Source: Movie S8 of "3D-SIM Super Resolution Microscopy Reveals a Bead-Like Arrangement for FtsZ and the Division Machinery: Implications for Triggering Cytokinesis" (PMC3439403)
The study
The authors use 3D structured illumination microscopy (3D-SIM), a super resolution method, to look at the bacterial cell division protein FtsZ in the Z ring at the division site of Bacillus subtilis and Staphylococcus aureus.

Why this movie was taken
It is one of the longer time-lapses of single Z rings in live B. subtilis. Strain SU570 carries ftsZ-gfp in place of the normal ftsZ gene, under the native promoter, so all FtsZ in the cell is GFP-tagged; cells were grown in Penassay broth at 30°C. Grey to white signal is FtsZ-GFP; no membrane marker is shown. Single panel: a 3D rendering of the ring, turned to be viewed in the axial plane, in a box with X, Y and Z axes in µm (labelled ticks 0.2 µm apart). Resolution is about 118 nm in x-y and 280 nm in z. One image per minute over a stated 10 min (10 frames in the file); fluorescence was normalized at each time point. The colour bar at lower right marks time, without numbers.

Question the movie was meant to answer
How is FtsZ-GFP distributed around the ring, and what happens to that distribution and to the ring's size over minutes?

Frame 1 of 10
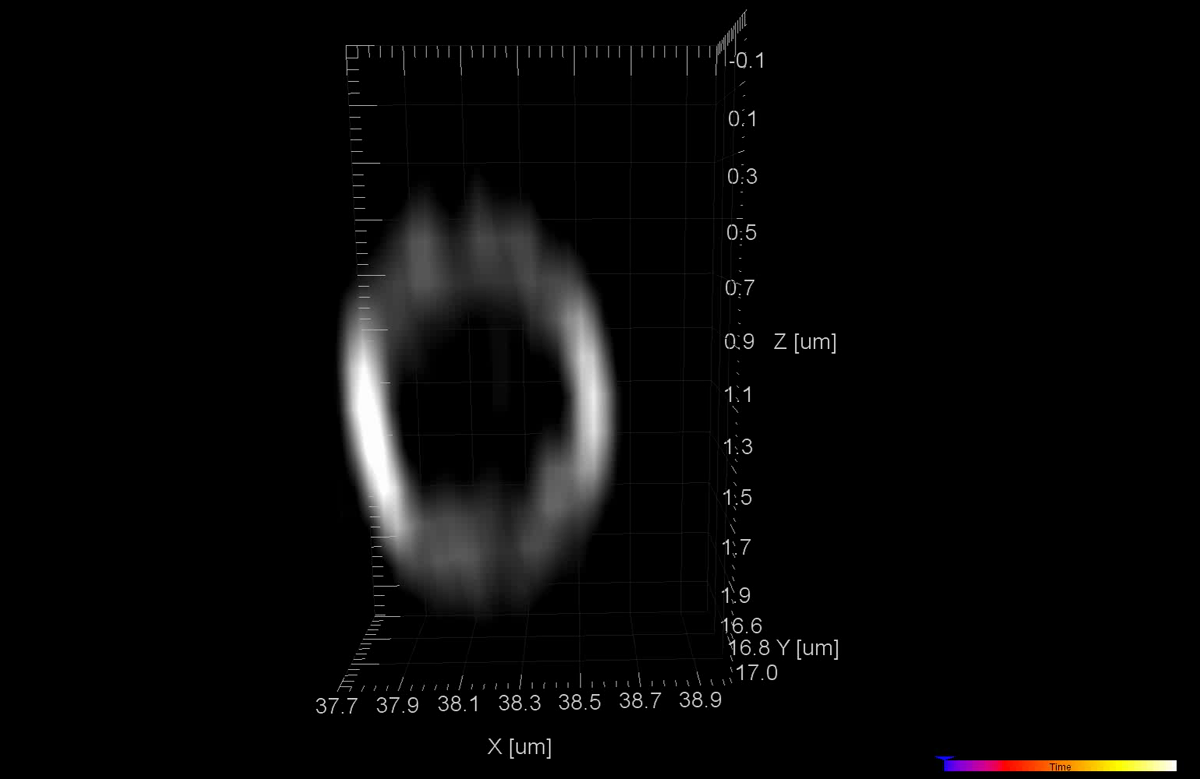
FtsZ, a tubulin-like GTPase, polymerises on the inner face of the membrane at midcell in *B. subtilis*, building the Z ring that recruits the wall-synthesis machinery for septation. From other work, FtsZ protofilaments are short and dynamic: GTP hydrolysis drives subunit turnover within seconds, while membrane anchors such as FtsA and SepF hold polymers in place. The ring therefore persists while its molecules are replaced, and it narrows as the septum grows inward. With all FtsZ GFP-tagged, this series can test whether the ring is a uniform band or a patchwork, and whether patches rearrange or the ring shrinks over minutes; one-minute sampling will miss individual subunit exchange.

At the start, the cell has an assembled ring with an open centre, about 0.8–0.9 µm across in x, a width consistent with little or no constriction, though no membrane marker confirms this. FtsZ is unevenly distributed: one lateral arc is densest, the opposite arc is weaker, and fainter patches separated by dimmer stretches occupy the top and bottom. Poorer z resolution stretches the ring vertically and probably exaggerates the top-and-bottom dimming, but it less readily explains the difference between the two sides. This suggests local differences in filament number or packing, with low-density stretches rather than demonstrable breaks.

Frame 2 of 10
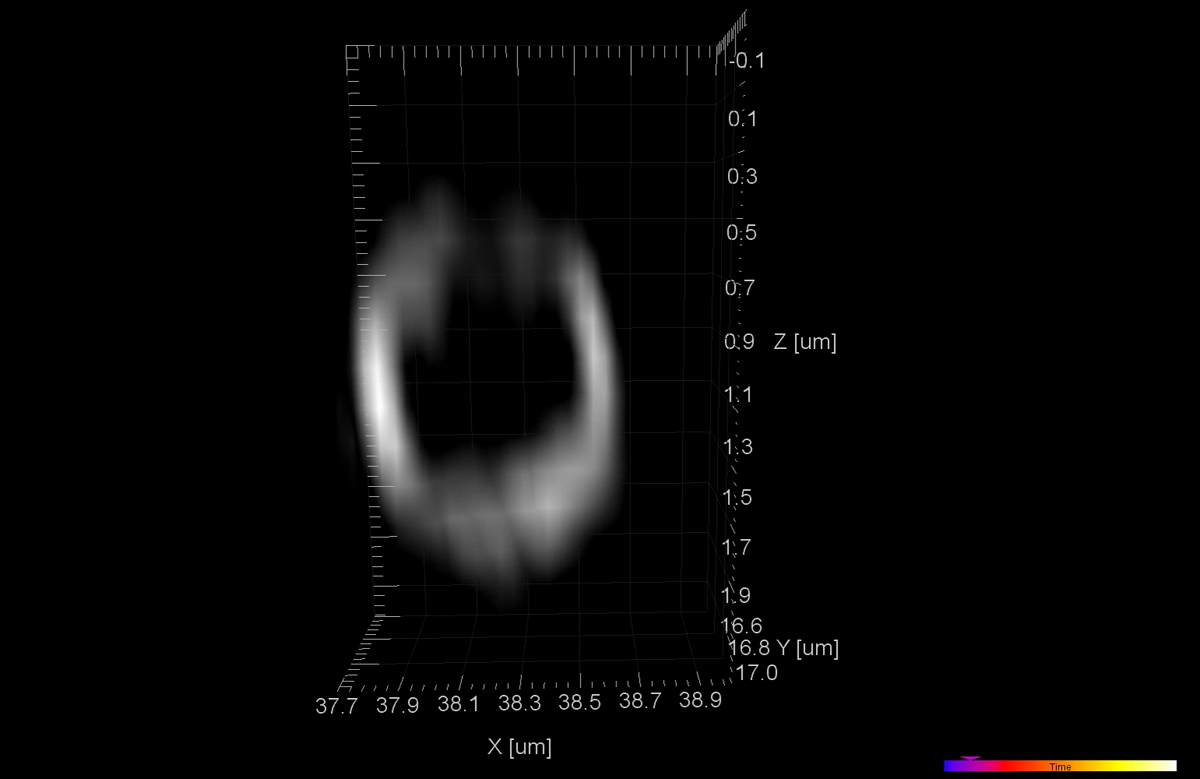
FtsZ has redistributed around the ring within one minute, while the ring itself has kept its size. The lower arc on the weaker side, dim at the start, now carries a dense patch, and the faint stretch at the bottom has partly filled in. The densest lateral arc has lost some of its lead, and FtsZ has thinned at the top of the ring, leaving a low-density stretch there. Because brightness is normalised at each time point, only relative gains and losses are readable, but uniform bleaching would not strengthen one arc while weakening others.

The likely basis is subunit turnover, with filaments shrinking or detaching in some places and assembling in others. Filaments moving along the membrane could give the same result: in later work, FtsZ treadmills at roughly 30 nm/s, fast enough to cross much of the ring between frames. The diameter in x remains near 0.9 µm, so this remodelling comes without detectable constriction.

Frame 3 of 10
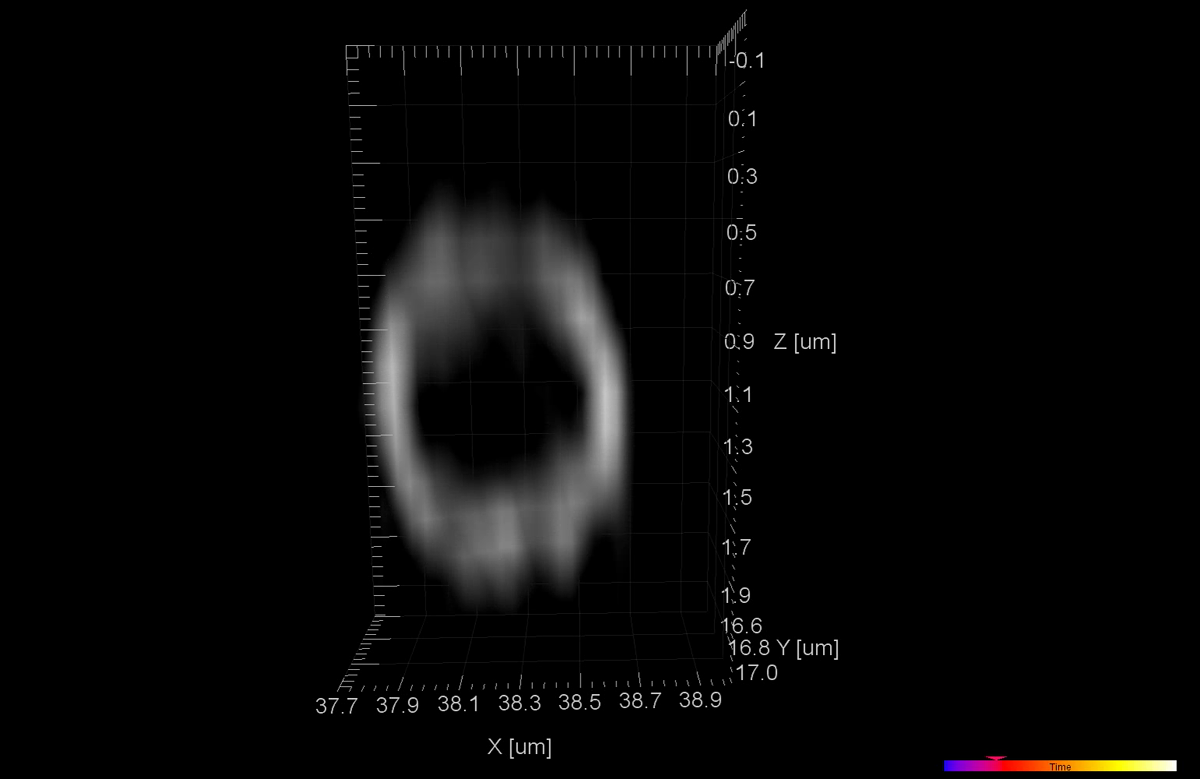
FtsZ is now spread more evenly around the ring, so the dense arc seen since the start was not a fixed feature. That arc has lost its lead, and the opposite side is now equally dense or slightly denser. The low-density stretch at the top has largely refilled, while the patch that appeared in the lower arc a minute ago has given way to weaker, separate clusters along the bottom. Dense and sparse regions can therefore form and disappear within about a minute.

Losses beside gains suggest that filaments are disassembling at some sites and assembling at others, probably through GTP-driven exchange with the cytoplasmic pool. Sideways filament movement could contribute, but no patch can be followed from one place to another at this sampling rate. The lateral walls are about 0.73 µm apart, centre to centre, against 0.78 µm at the start. The ring may be starting to narrow, but a difference of about 0.04 µm over two intervals could also come from a slight tilt. FtsZ rearrangement is far larger than any change in ring size.

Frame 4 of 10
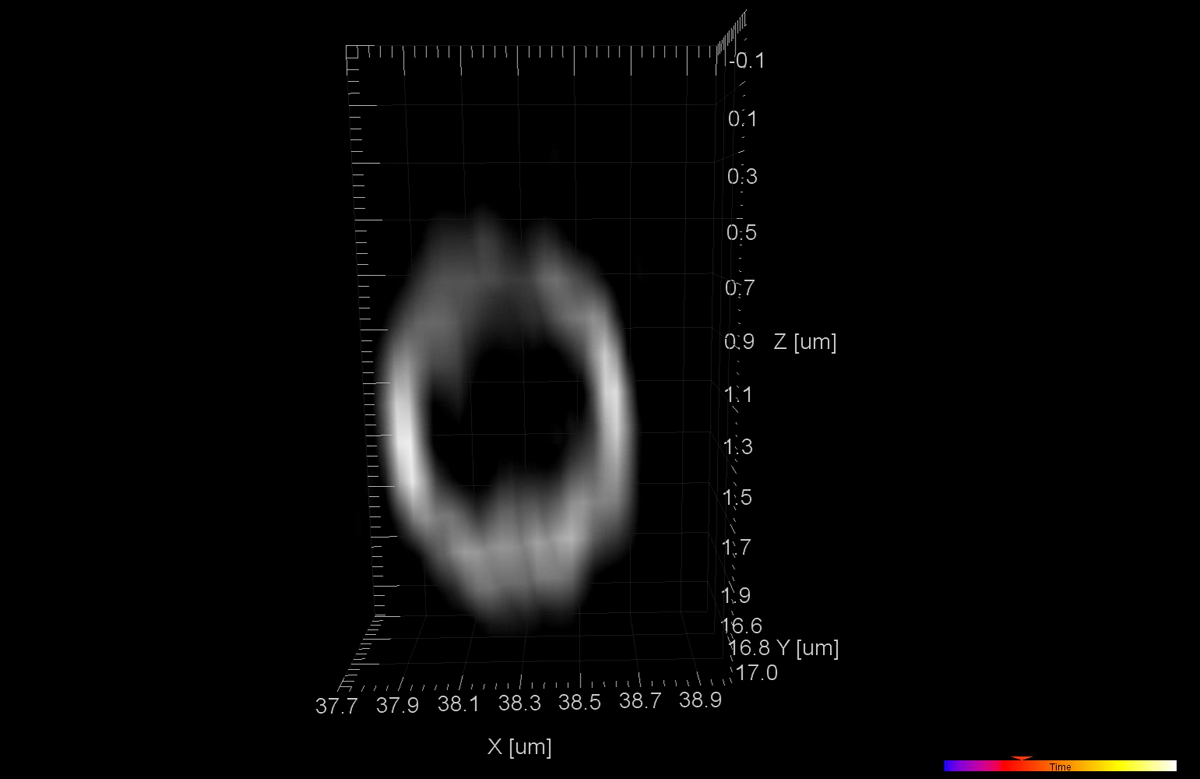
FtsZ is again concentrating in parts of the ring, so the more even distribution a minute ago was a passing state. At the bottom, the separate clusters have merged into a dense, nearly continuous band. The low-x side again has the brightest peak, now lower along that side by more than the small drift of the whole ring, while FtsZ remains sparse at the top, with its faintest stretch between two weak patches. Normalisation limits this to relative density, but it would not by itself change where the peaks lie.

Local filament assembly and loss could produce this, as could filaments sliding or treadmilling along the membrane. The lower peak on the low-x side would fit movement, but its shift of about 0.2 µm is below the axial resolution, the wall was nearly uniform a minute earlier, and one step per minute cannot distinguish travel from new assembly there. The centre stays open and the spacing between the lateral walls hardly changes in this minute, at about 0.73 µm, although it remains below the starting 0.78 µm. This redistribution therefore needs no matching change in ring size.

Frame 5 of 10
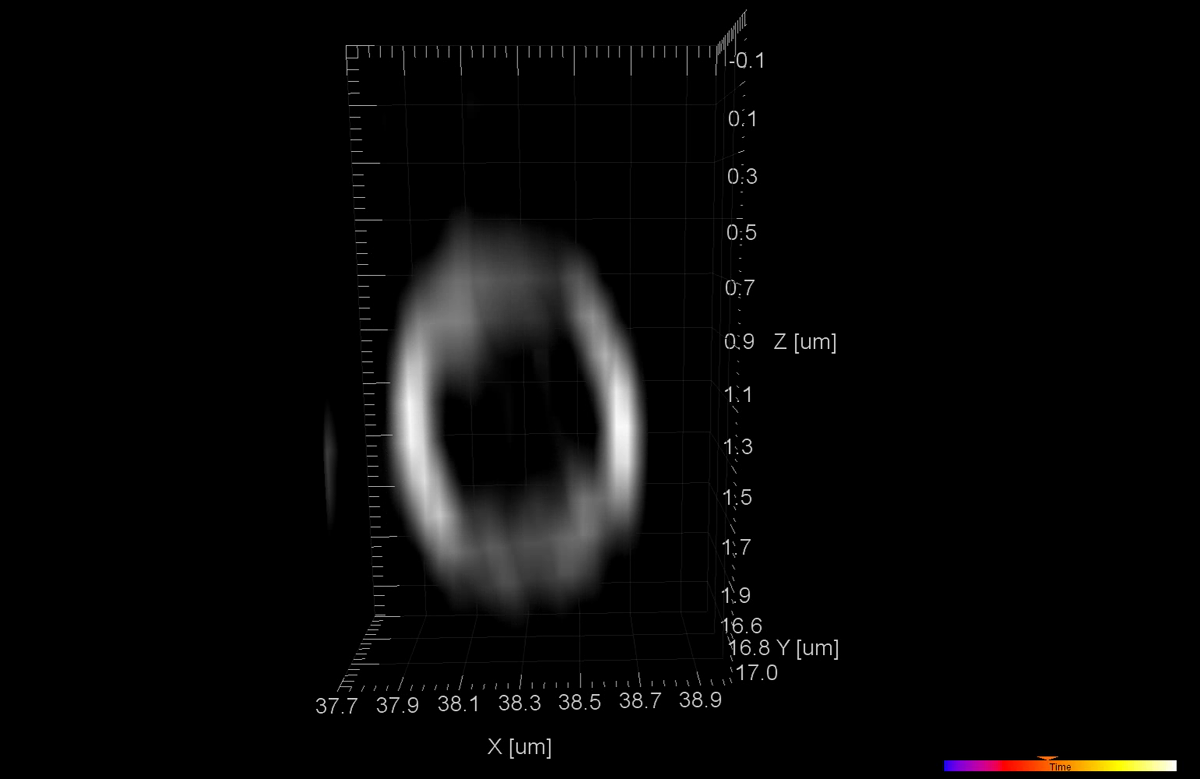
FtsZ has become concentrated in two opposing lateral arcs, as the bottom of the ring has lost much of its relative density. The high-x side has caught up with the low-x side, with its peak now slightly lower along the wall, while the nearly continuous bottom band of a minute ago has thinned to a weak one. At the top, the faint stretch between the two patches has partly filled in. Normalisation and poorer z resolution favour bright sides, but neither easily explains the bottom fading while the gap at the top fills.

Filaments have probably disassembled along the bottom while others assembled or gathered at the sides. The low-x peak has not continued downward, so the previous minute's shift was not the start of slow, steady travel; a fast-moving patch could not be followed at this sampling. The faint streak outside the ring lies at the box edge and is probably FtsZ in a neighbouring cell, not FtsZ leaving the ring. The lateral walls have come slightly closer each minute and are now about 0.72 µm apart, against 0.78 µm at the start, so slow constriction is possible but not yet established.

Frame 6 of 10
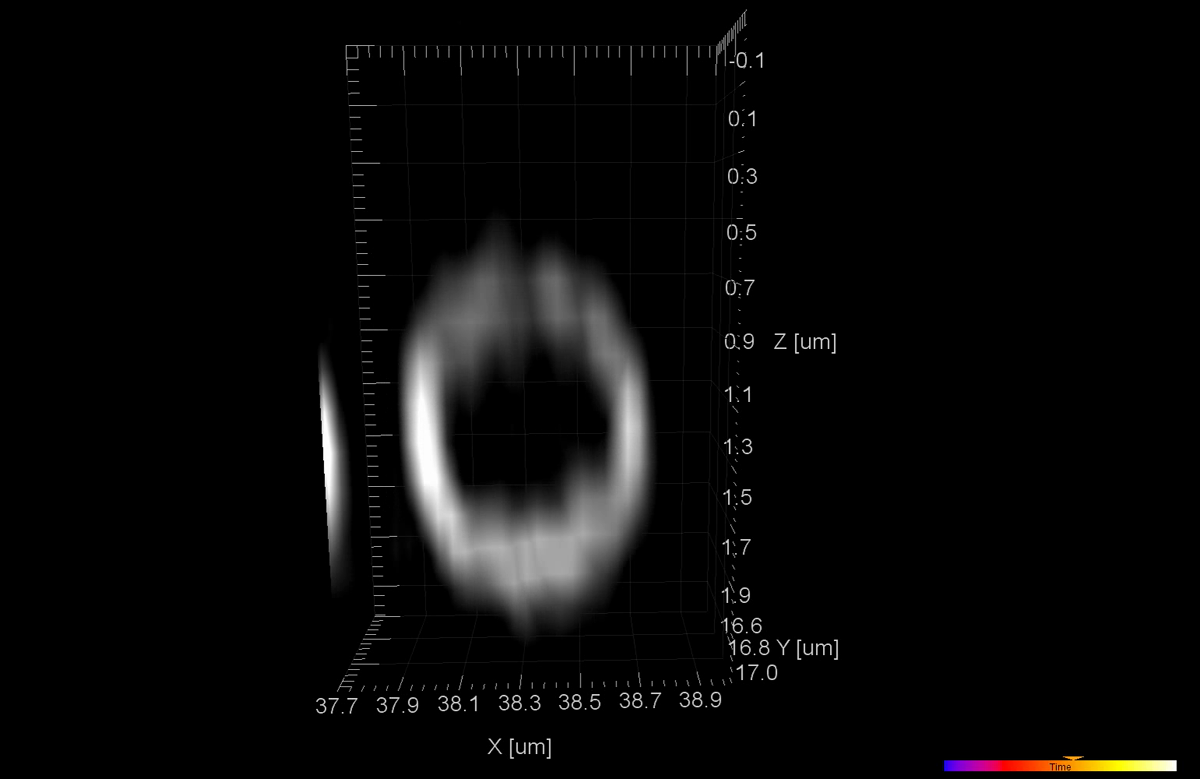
FtsZ has built back up along the bottom of the ring, reversing the previous minute's loss: a broad, nearly continuous dense band now spans the arc that had thinned. The high-x side has lost relative density, leaving the low-x side dominant, and the top has split again into patches around a sparse stretch. Opposing lateral arcs were therefore another passing arrangement. Some FtsZ may have shifted from the high-x side into the adjoining bottom arc, but local disassembly and reassembly from the cytoplasmic pool would look the same. The top has repeatedly been sparse, perhaps from fewer filaments there, although weak z resolution could contribute.

The ring has drifted slightly toward higher x with its centre open. Its lateral walls are about 0.71 µm apart, continuing the small step-by-step narrowing from 0.78 µm, which suggests slow constriction alongside the rearrangement. The signal outside the ring is now bright and cut off by the box edge, as expected of FtsZ in a neighbouring cell drifting into view.

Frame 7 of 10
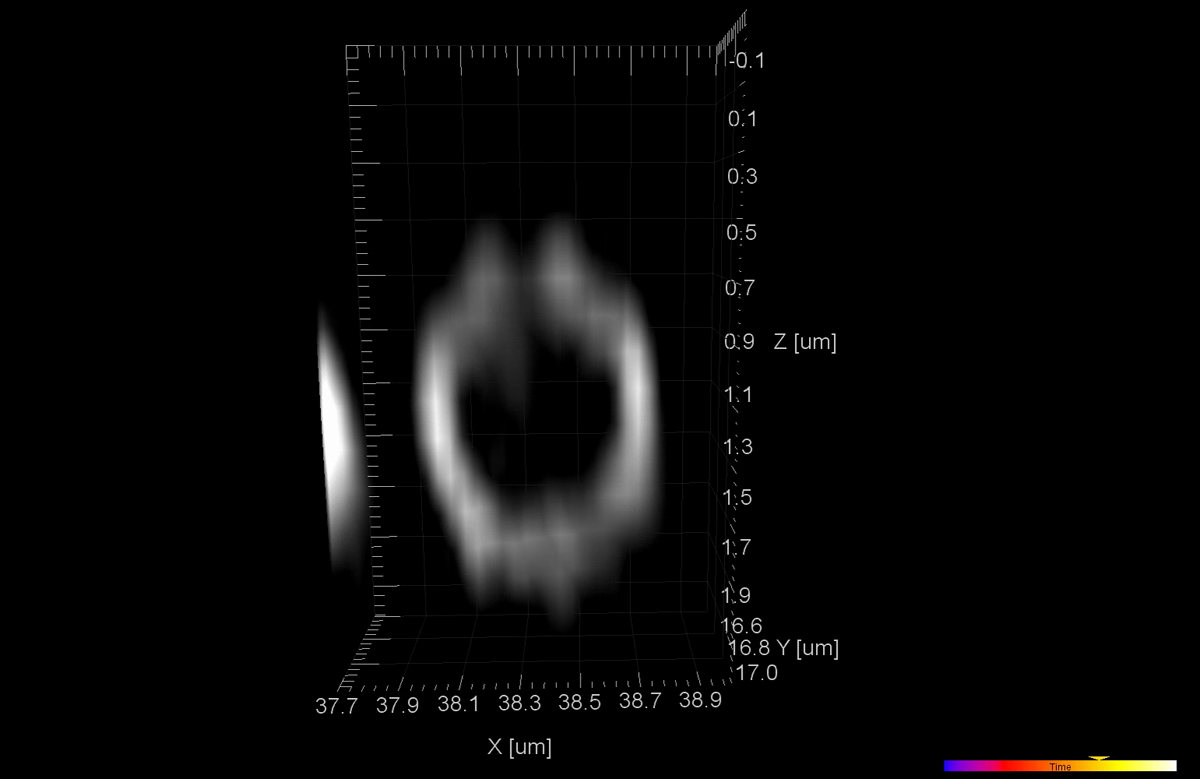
FtsZ has thinned along the bottom of the ring again, so the dense band rebuilt a minute ago lasted about a minute. Relative density has risen on the high-x side, which now nearly matches the low-x side, while a patch stands out at the lower low-x corner. At the top, two patches still flank a sparse stretch. This resembles the two-sided arrangement of two minutes ago, but with a different bottom pattern, so it is not an exact repeat.

FtsZ lost from the bottom may have moved into the adjoining high-x arc, or filaments may have disassembled in one place and assembled in the other. Both lateral peaks lie higher, but about half of that shift is whole-field drift, shared by the neighbouring signal, and the remainder is well below the axial resolution, so it is poor evidence for sliding.

The lateral walls are now about 0.69 µm apart, roughly 11% closer than at the start. A steady decrease over six intervals points to slow constriction while FtsZ keeps rearranging, although a gradual tilt could contribute. Faint haze inside the upper low-x arc is probably axial blur, not inward septal growth.

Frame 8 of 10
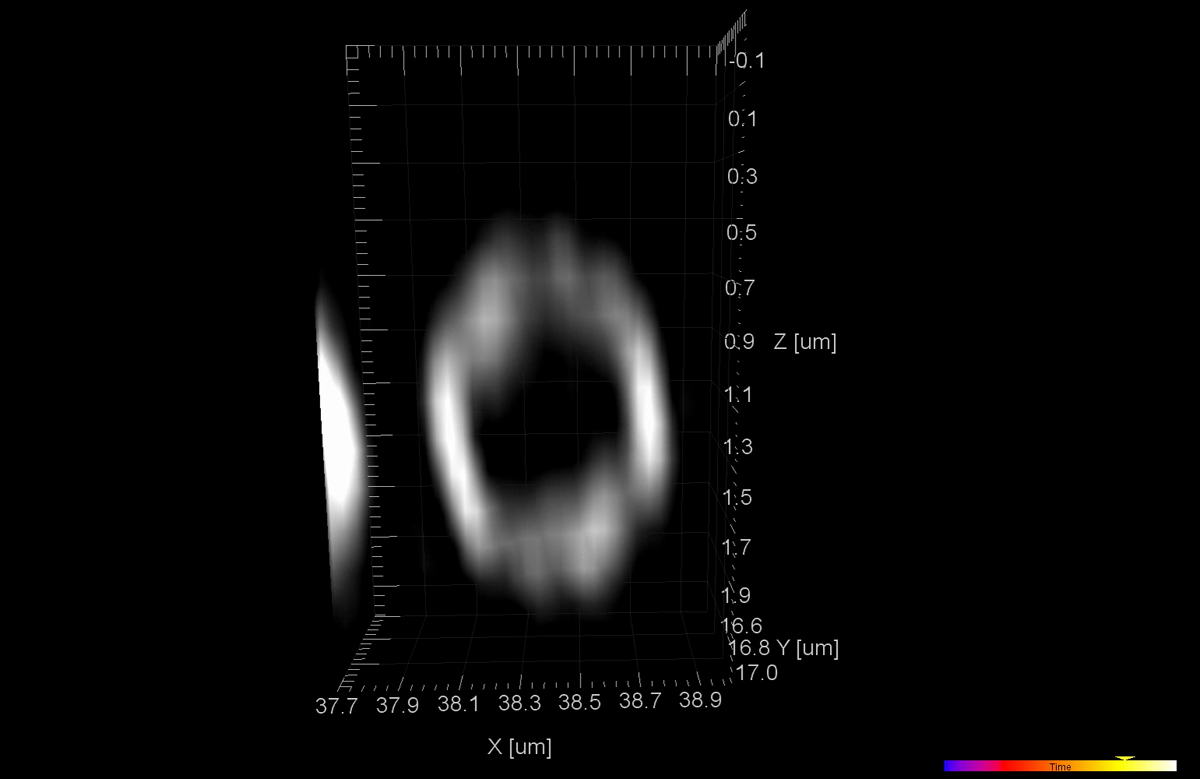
FtsZ has kept its two-sided concentration for another minute, but the density within and between the lateral arcs has been reshuffled. On the high-x side the peak now sits lower along the wall, and a new dense patch has formed in the adjoining bottom arc, separated from it by a dimmer notch. The separate patch at the lower low-x corner has blended into a longer dense low-x arc. At the top, FtsZ has partly refilled the sparse stretch, and the upper low-x patch has strengthened.

The lower high-x peak and new bottom patch could reflect filaments moving along the membrane. However, the peak shift is below the axial resolution, and local disassembly with assembly nearby fits equally well. The inner haze now hangs beneath the stronger upper low-x patch, supporting axial blur over septal ingrowth.

The ring has drifted slightly toward higher x with its centre open. Its lateral walls, about 0.69 µm apart, have hardly moved in this minute but remain well inside their starting separation of 0.78 µm. A large redistribution has therefore come with almost no change in size over the same minute.

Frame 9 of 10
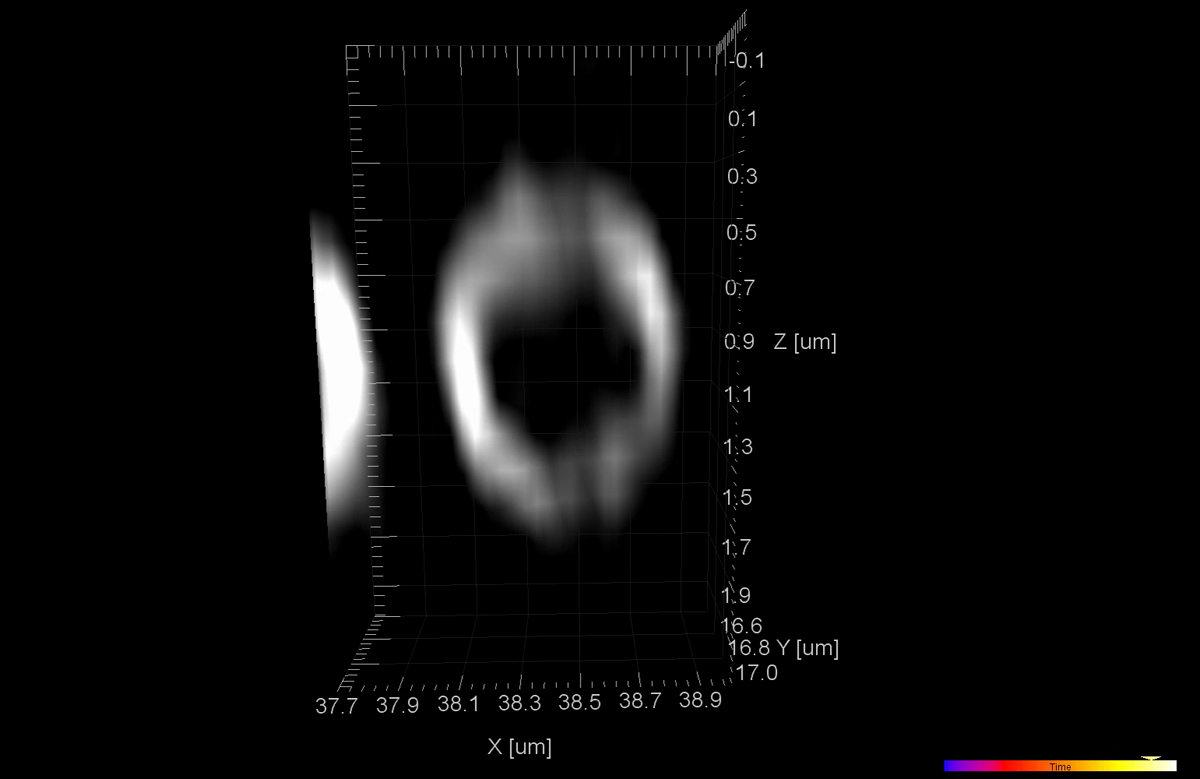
FtsZ has shifted its balance toward the low-x side, while on the high-x side it has gathered in the upper wall and left the lower one. The dense patch in the bottom arc on the high-x side has faded within a minute, along with the lower part of the adjoining wall. FtsZ is now relatively denser at the lower low-x corner, with a sparse stretch between it and the faded patch. At the top, the narrow middle patch has gone and FtsZ forms two broader shoulders around a weak stretch.

The ring and its neighbour have both risen by roughly 0.25 µm, so this is stage or focus drift. Allowing for that, the low-x peak has moved little, while the high-x peak sits higher, reversing its earlier descent. Slow, steady travel of one patch would not reverse like this. Fast treadmilling is not excluded: at the roughly 28 nm/s reported for mature and constricting rings in this species [PMC8079713], a filament that lasted long enough could cover about 1.7 µm, most of the circumference, between images.

The ring's height has not clearly changed, but its lateral walls are now about 0.67 µm apart, continuing the slow decrease from 0.78 µm. Slow constriction is the likelier reading, and FtsZ is still redistributing as it proceeds.

